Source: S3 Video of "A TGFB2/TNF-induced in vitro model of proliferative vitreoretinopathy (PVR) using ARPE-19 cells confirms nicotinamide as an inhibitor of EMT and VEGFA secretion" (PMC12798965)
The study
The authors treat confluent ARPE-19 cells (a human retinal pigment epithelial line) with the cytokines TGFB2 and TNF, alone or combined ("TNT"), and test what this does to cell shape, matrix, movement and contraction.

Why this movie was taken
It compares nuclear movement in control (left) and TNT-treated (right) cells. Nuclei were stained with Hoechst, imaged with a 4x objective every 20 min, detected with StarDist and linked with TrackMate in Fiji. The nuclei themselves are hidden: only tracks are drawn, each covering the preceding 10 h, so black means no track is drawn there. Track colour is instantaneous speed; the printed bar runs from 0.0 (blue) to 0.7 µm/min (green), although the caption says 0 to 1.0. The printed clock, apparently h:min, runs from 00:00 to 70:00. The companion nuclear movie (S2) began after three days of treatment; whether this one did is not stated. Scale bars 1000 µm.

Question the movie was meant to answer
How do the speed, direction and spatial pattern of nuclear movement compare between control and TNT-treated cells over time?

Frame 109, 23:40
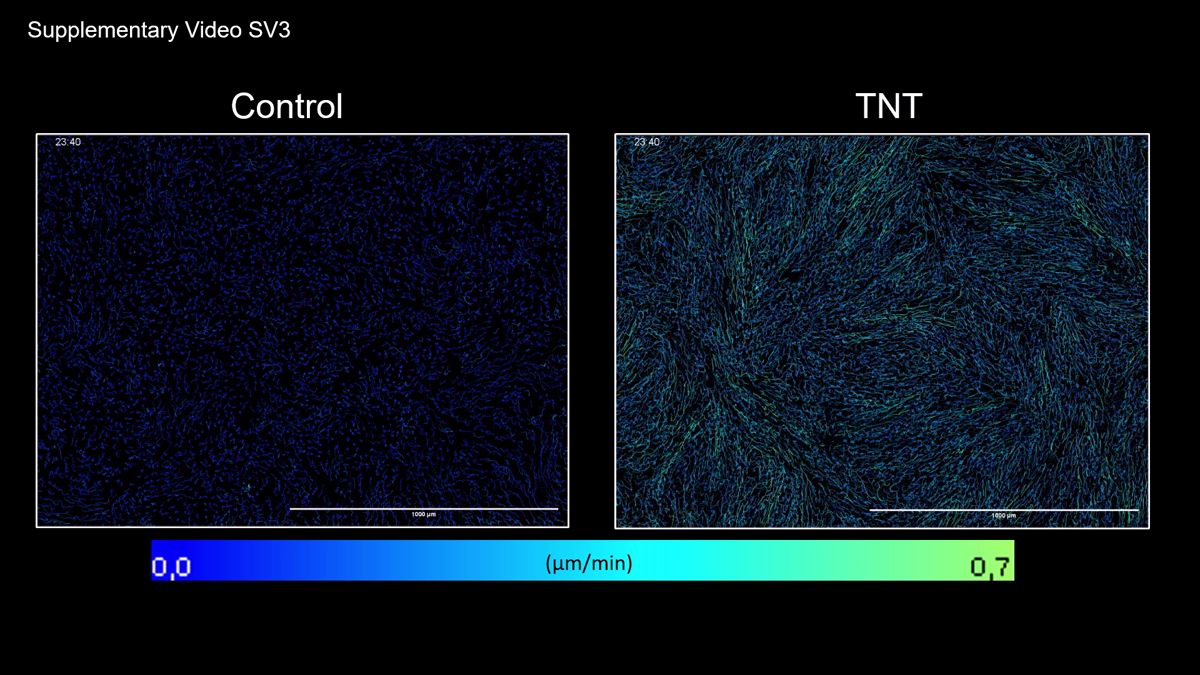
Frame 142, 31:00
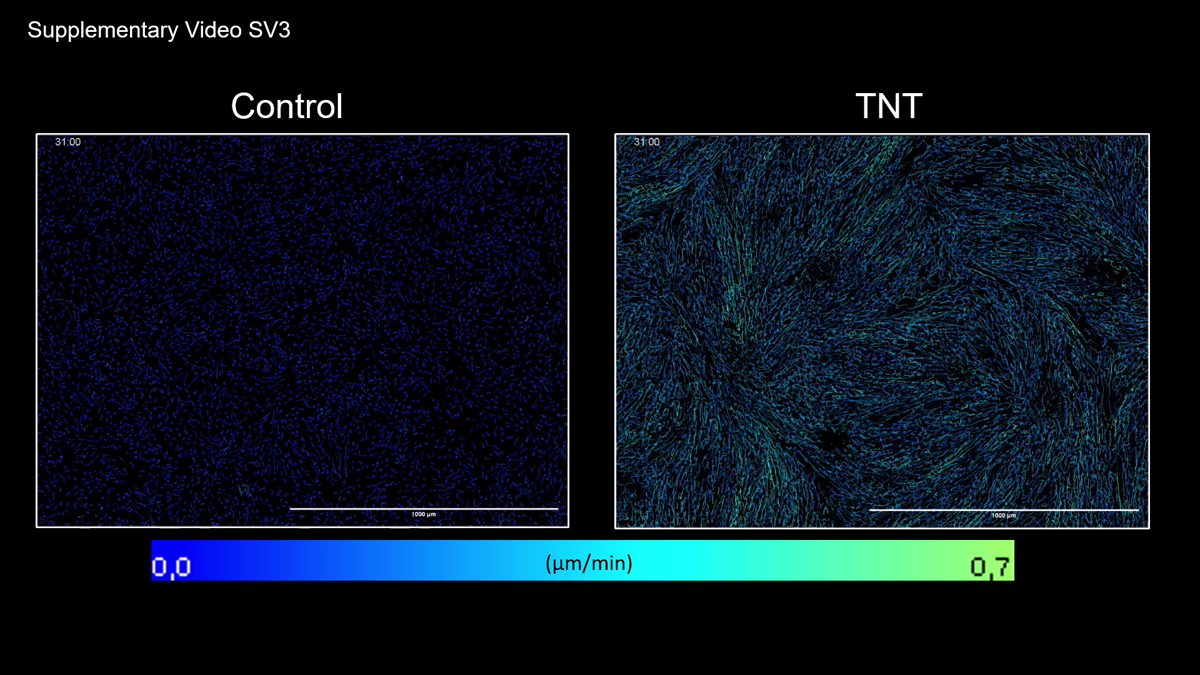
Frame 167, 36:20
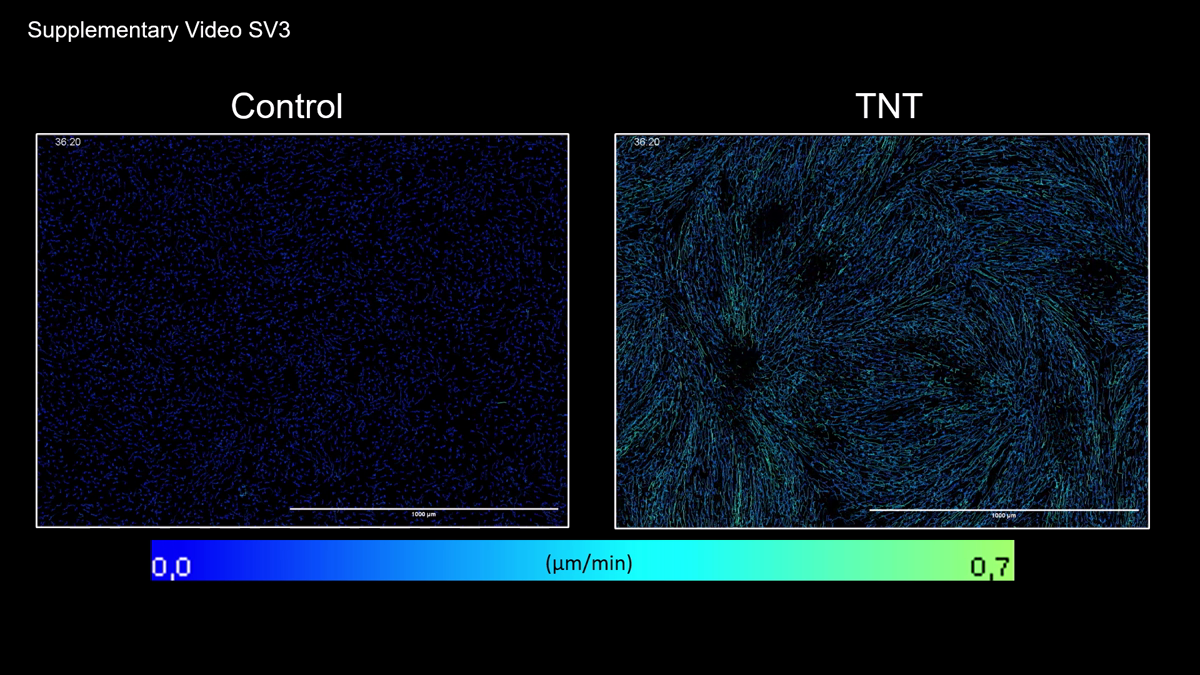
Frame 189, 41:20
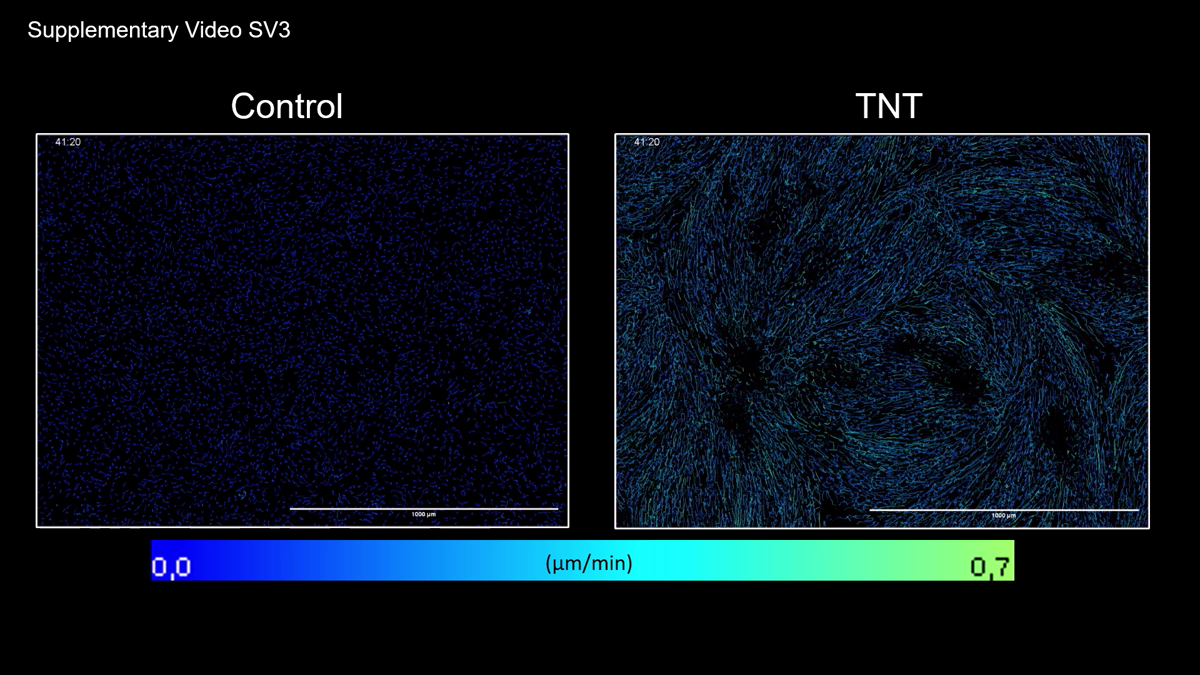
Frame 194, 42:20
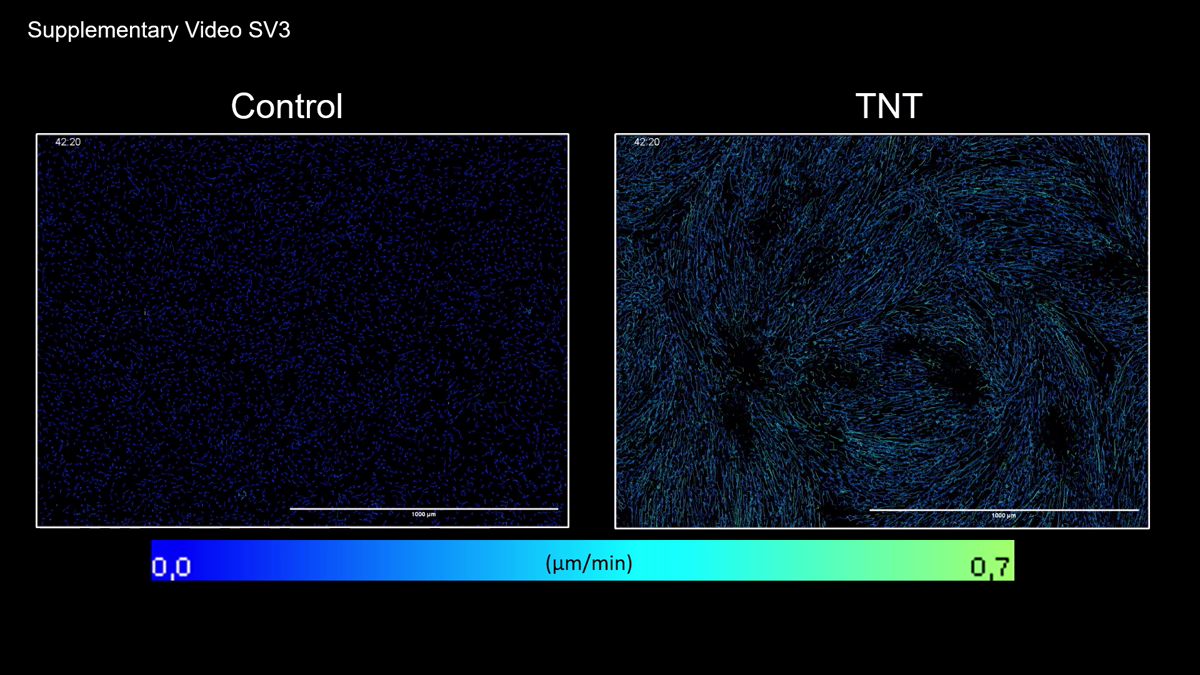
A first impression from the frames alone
A two-pole, lens-shaped track pattern appears before the dense ridge, which then forms along the line joining the poles. Seen: from about 24-31 h, paths fan out from the left node, arch above and below, and draw together again at a second focus right of centre. Track-free patches open near both foci first (about 34-38 h). The low-track band then fills in between them (42-54 h) into one long ridge. The companion nuclear movie shows this ridge is crowded, not torn. The notes describe the node, the swirl and the ridge separately, but not that the path geometry marked the ridge's ends and axis hours earlier. Known: contracting foci in fibrous matrix can align the material between them, and aligned spindle cells gather at some nematic defects. Inference: the two foci may be mechanically linked, or two defects may share an aligned bridge, so the position of a scar-like band could be predicted from early alignment. This is one field, so it could be coincidence.

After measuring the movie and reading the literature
Neighbouring cell clusters merge into one mound
In one filmed patch of scar-model eye cells, a lens-shaped aligned area did appear before a dense mound formed in it, but equally lens-shaped areas nearby formed no mound, so the lens shape alone did not forecast it.

The claim that an early lens of aligned tracks forecasts the later ridge came out against, in the one field available. I searched 4000 lens placements at 20-27 h and asked whether lens-like areas later became dense along their axis. They did not (r = 0.02-0.05), while early cell density did relate to later density (0.62-0.67). Of the six best separate lenses at 23.7 h, one became the ridge; the strongest ended among the sparsest areas. Placements overlap, so this is a failure to support, not proof of absence.

What was seen is narrower. The lens itself is real in the tracks: it beats 99.6% of same-length placements at 23.7 h and all 250 from 27 h. Its poles were chosen from later density, however, and nuclear texture fits plain parallel alignment better in 8 of 10 frames. Density builds at both poles by 31-36 h while one point between them stays lower, then that point overtakes both by 50 h. But at 24 h the middle was denser than either pole, and the future ridge zone was already at the 89th-90th percentile of crowding at 16-24 h.

The ridge is not a band joining two poles. It starts about 0.18 mm from the left node and shrinks to one mound. A third, inner cluster forms its core. Tracers carried on mean nuclear flow from 36.5 h reach the ridge in 29 of 29 cases from the inner cluster, 20 of 26 from the right and 0 of 25 from the left. These are flow tracers rather than followed cells, and crowded nuclei are undercounted. The simplest account is that neighbouring aggregates came together. Why is untested: no force, matrix or cutting data exist for this field.

Defects are unsettled. Both poles wind as +1/2 in 22 of 24 large-radius readings but 10 of 24 small ones. Across the field, 2 of 6 plus and 2 of 6 minus defects at 23.7 h ended dense; for 31 h defects, 5 of 6 plus did.

Repeats: 0 of 2 independent movies, neither a fair test. Fig 2B appears to be this field flipped; S5 Fig and Fig 5A show other aggregates without a clear ridge; S4 Fig is a single time point.

The paper reports convergence, aggregation and early inference of aggregation, and S3 Fig plots this field. The nearest opened work ties clustering to +1/2 and +1 defects in stromal cells. What is left as new is small: one case of neighbouring ARPE-19 aggregates joining.

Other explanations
1. Lens geometry forecasts the ridge (about 5%). Against: over 4000 lens placements, lens score correlates with later density on the lens axis at r = 0.05, 0.05, 0.02 (20, 23.7, 27.2 h), and 0.07-0.09 after removing early density; early density gives 0.62-0.67. Of the six best separate lenses at 23.7 h, 1 of 6 became dense along its axis; the strongest ended at the 4th percentile. Placements overlap and the field is one, so this fails to support a forecast here rather than excluding it everywhere.
2. Two mechanically linked poles (about 10%). For: aligned tracks between them, right cluster moving inward. Against: 0 of 25 left tracers enter the ridge. Test needed, not possible here: cutting, force or matrix imaging.
3. +1/2 defects set aggregate sites (about 20% as a contributor). For: both poles wind +1/2 at large radius; of the 31 h defects, 5 of 6 plus sites lay above median density at 57.7 h. Against: of the 23.7 h defects only 2 of 6 plus sites did, the same as minus (2 of 6); minus sites at 31 h also reached 0.93 and 0.68.
4. Early crowding sets the site (about 45% as a contributor). For: r = 0.53 and box percentiles. Against: excess only 10-20%, and 10% of boxes were as crowded.
5. Gap or tracking artefact. The black band is failed segmentation, but S2 shows real crowding. Rejected.

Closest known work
Nearest: PMC10977694 (opened, passages): stromal cells cluster at +1/2 and +1 defects and are sparse at -1/2; pattern order predicts chondrogenesis. Same: alignment pattern related to condensation. Differs: this field does not follow that rule consistently.
PMC10019763 (opened, passages): myoblasts, and RPE1 cells, form bilayers at stationary +1/2 defects by convergence to the core, matrix dependent. Same: aligned sheet piles up. Differs: crisscross bilayers.
PMC7675981 (opened, passages): mesothelioma nodules arise by contractility, nodes joined by multicellular strands. Differs: cell type.
PMC5515442 (opened, passages): ARPE-19 with TNF and TGFB2 become spindle-shaped and pile into aggregates in 48-72 h. Same system; no orientation or merging analysis in passages read.
PMC10372565 (abstract only): density at imposed defects in fibroblasts not explained by migration.
Left as new: one field's timing and the joining of two neighbouring ARPE-19 aggregates.

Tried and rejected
Lens as a forecast: r 0.02-0.05, 1 of 6 lenses. Early net convergence as a forecast: weak, r 0.28-0.29 at 18-30 h (null bounds 0.08-0.13), below density alone at 24 h, 0.53. Defect charge: 2 of 6 plus and 2 of 6 minus sites dense for 23.7 h defects, 5 of 6 plus for 31 h defects; too few to settle. Axis match (ridge 4.2 degrees, pole line 3.8): nearly built in, as clusters on that line made the ridge. Hole: rejected. Fig 2B as replicate: rejected.

